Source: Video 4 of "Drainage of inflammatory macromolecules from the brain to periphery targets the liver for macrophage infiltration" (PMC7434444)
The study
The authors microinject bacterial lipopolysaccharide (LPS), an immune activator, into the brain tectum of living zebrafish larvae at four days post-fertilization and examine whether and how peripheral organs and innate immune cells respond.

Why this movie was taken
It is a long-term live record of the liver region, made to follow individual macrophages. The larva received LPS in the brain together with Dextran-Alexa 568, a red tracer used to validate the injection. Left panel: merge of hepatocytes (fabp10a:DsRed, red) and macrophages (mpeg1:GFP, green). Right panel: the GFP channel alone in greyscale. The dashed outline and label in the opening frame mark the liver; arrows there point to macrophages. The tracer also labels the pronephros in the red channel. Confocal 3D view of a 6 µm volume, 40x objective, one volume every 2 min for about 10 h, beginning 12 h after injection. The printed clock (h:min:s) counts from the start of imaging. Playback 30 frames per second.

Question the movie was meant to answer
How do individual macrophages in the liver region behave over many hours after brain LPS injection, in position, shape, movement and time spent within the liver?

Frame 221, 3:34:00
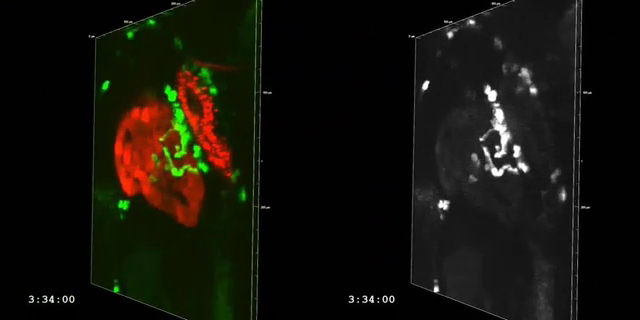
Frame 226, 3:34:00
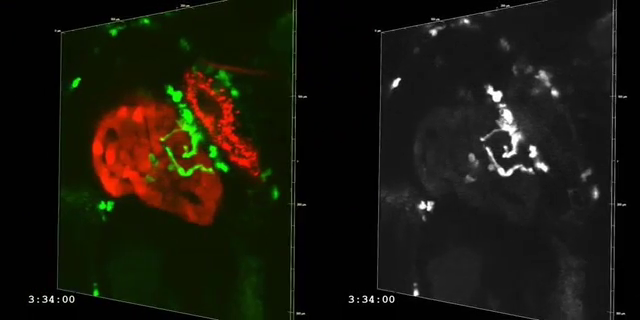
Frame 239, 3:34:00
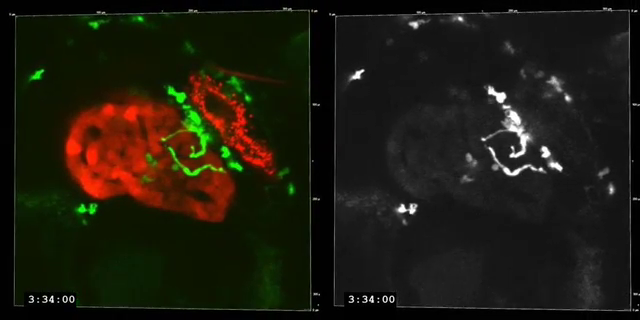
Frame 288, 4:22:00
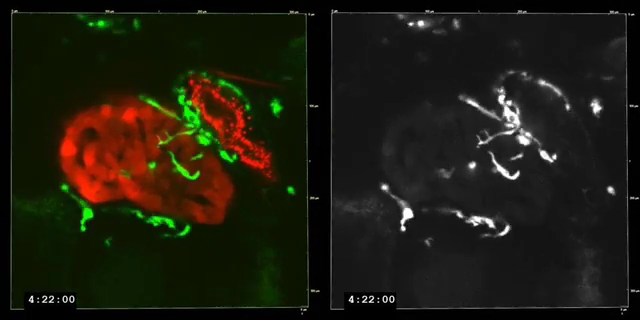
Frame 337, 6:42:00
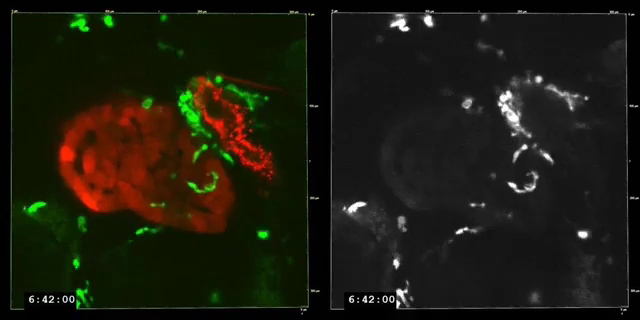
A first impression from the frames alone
The mouth of the slit is a repeated meeting place for macrophages inside and outside the liver, possibly a portal. At 3:36 a thin mpeg1:GFP process stands at the upper edge near the slit. By 5:34 a border macrophage stretched along the liver surface ends almost exactly where the rod in the slit ends. At 6:06 the inner cell is at the mouth while a rounded macrophage sits just outside. The rounded cell then holds that spot at 6:36, 6:42 and 7:40, after the inner cell has faded. Repeated convergence on one surface site suggests an opening or a local signal that lets cells exchange across the liver edge, a second candidate besides the kidney-facing border. No crossing is seen.

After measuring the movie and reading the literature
Two liver macrophages come close; no crossing seen
In one zebrafish larva, one macrophage in a narrow channel of the liver came within about 5–10 µm of a macrophage on the liver surface, but the two stayed separate in every frame measured and nothing showed that the spot is an entrance.

No label for vessels or the liver's lining, no depth beyond 6 µm and no second event are available for this larva. A portal therefore cannot be proved or excluded; the movie simply gives no support for one.

The approach itself is real. One rod-shaped macrophage enters a dark slit at 5:02, slides to its upper end and is last detected at 6:30. A surface macrophage lies outside. Their gap was measurable in 30 of 32 frames: separate in all 30, under 10 pixels (about 10 µm) in 15, and 5-7 pixels at 5:34-5:40. The rounded outer cell did not stay from 6:06 to 7:40; it was away at 346-350 and one came back at 352. The 3:36 process is essentially one held time point.

The slit is probably a sinusoid. GFP appeared in it briefly in four earlier events, one of which may be a neighbour's process and one of which was measured but not viewed. The authors plot single-time-point dots on the same line, and the rod's own track, which ends below the surface. In plane, a bright hepatocyte lies between slit and edge.

The mouth was not where surface cells spent most time. Over 116 late frames occupancy was 38% at the mouth and 82% about 17 µm kidney-ward. The outer cell covered x130-146 in all 26 frames before the rod came, about 72 minutes; occupancy there was 62% with the rod and 57% in other late frames. A surface cell also passed at about frames 81-84 with no inner partner.

Some results go the other way. The mouth bin had more separate visits, 13, than any other surface bin. Bins at x135-150 and 140-158 were occupied in 100% of rod frames, against 73% and 84% overall; shifting the rod interval matched this in 14-15% of positions. With one event that test is weak, so a local signal stays at 0.15. Early in the movie the mouth region was nearly empty (3%), so surface cells spread there later rather than always standing there.

In the two other movies with labelled hepatocytes, none showed a clear repeated site, though Video 1 has two unregistered approaches along one flank. Video 8 shows macrophages along the dorsal edge at 3 h.

Best account: overlap of a channel macrophage with surface macrophages, about 0.65. Both are plotted separately in Figure 1-supplement 5b. Mouse cavity macrophages also gather on injured liver surface. What is left as new is one measured close approach, cause unknown.

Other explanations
1. Local signal or contact drawing cells to the mouth, about 0.15. For: process at 313-315, 15 of 30 gaps <10 px, 13 visits, 100% occupancy of two bins with the rod present. Against: outer cell there about 72 min before the rod; shift fractions 0.14-0.44; peak 17 µm away. The test has one event and cannot exclude it.
2. Portal or gap in the surface, about 0.05. For: closest approach about 5 px. Against: separate in 30 of 30 measured frames, hepatocyte between in plane, no crossing. A route outside the 6 µm slab is untested.
3. Inner cell leaves and becomes the outer cell, about 0.03. Against: both visible together in rod frames.
4. Display or compression artefact, about 0.02. Against: both cells persist for many frames in the separate GFP panel.
5. Surface vessel or body-cavity lining holds the outer cells: cannot tell; compatible with the best explanation. The remaining probability is for mixtures or causes not listed.

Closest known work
Nearest: PMC7434444 (source, passages and figures opened). Same cells, plotted as separate tracks. Left as new: only the measured close approach in one larva, with no cause shown.
PMC8129080 (passages opened): mouse cavity macrophages gather on injured liver surface without deep entry; differs in species, injury and lineage tracing, and our surface cells' origin is unknown.
PMC6328554 (passages opened): macrophages recruited to chemically damaged zebrafish liver; no surface entry site found in those passages.
PMC9338095 (abstract only): peritoneal macrophages enter metastases that breach liver mesothelium.
PMC8437435, PMC9827561 (abstracts only): preferred leukocyte crossing sites in endothelium, a different barrier.

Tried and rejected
A ray-based liver outline failed as red signal faded and was replaced by a column-wise upper edge with registration; x≥175 is unreliable because the pronephros joins it. The filtered bridging measure was replaced by raw object gaps. Attraction of surface cells by the rod was tested by before/during/after occupancy and circular shift; it was not shown, and not excluded with one event. Video 3 as evidence of a lasting dorsal group: green-only area was 567-1334 px early and fell to about 20-560 px late, but the view is zoomed by frame 621, so persistence is not shown. Video 9's field showed only a few cells and no liver outline.

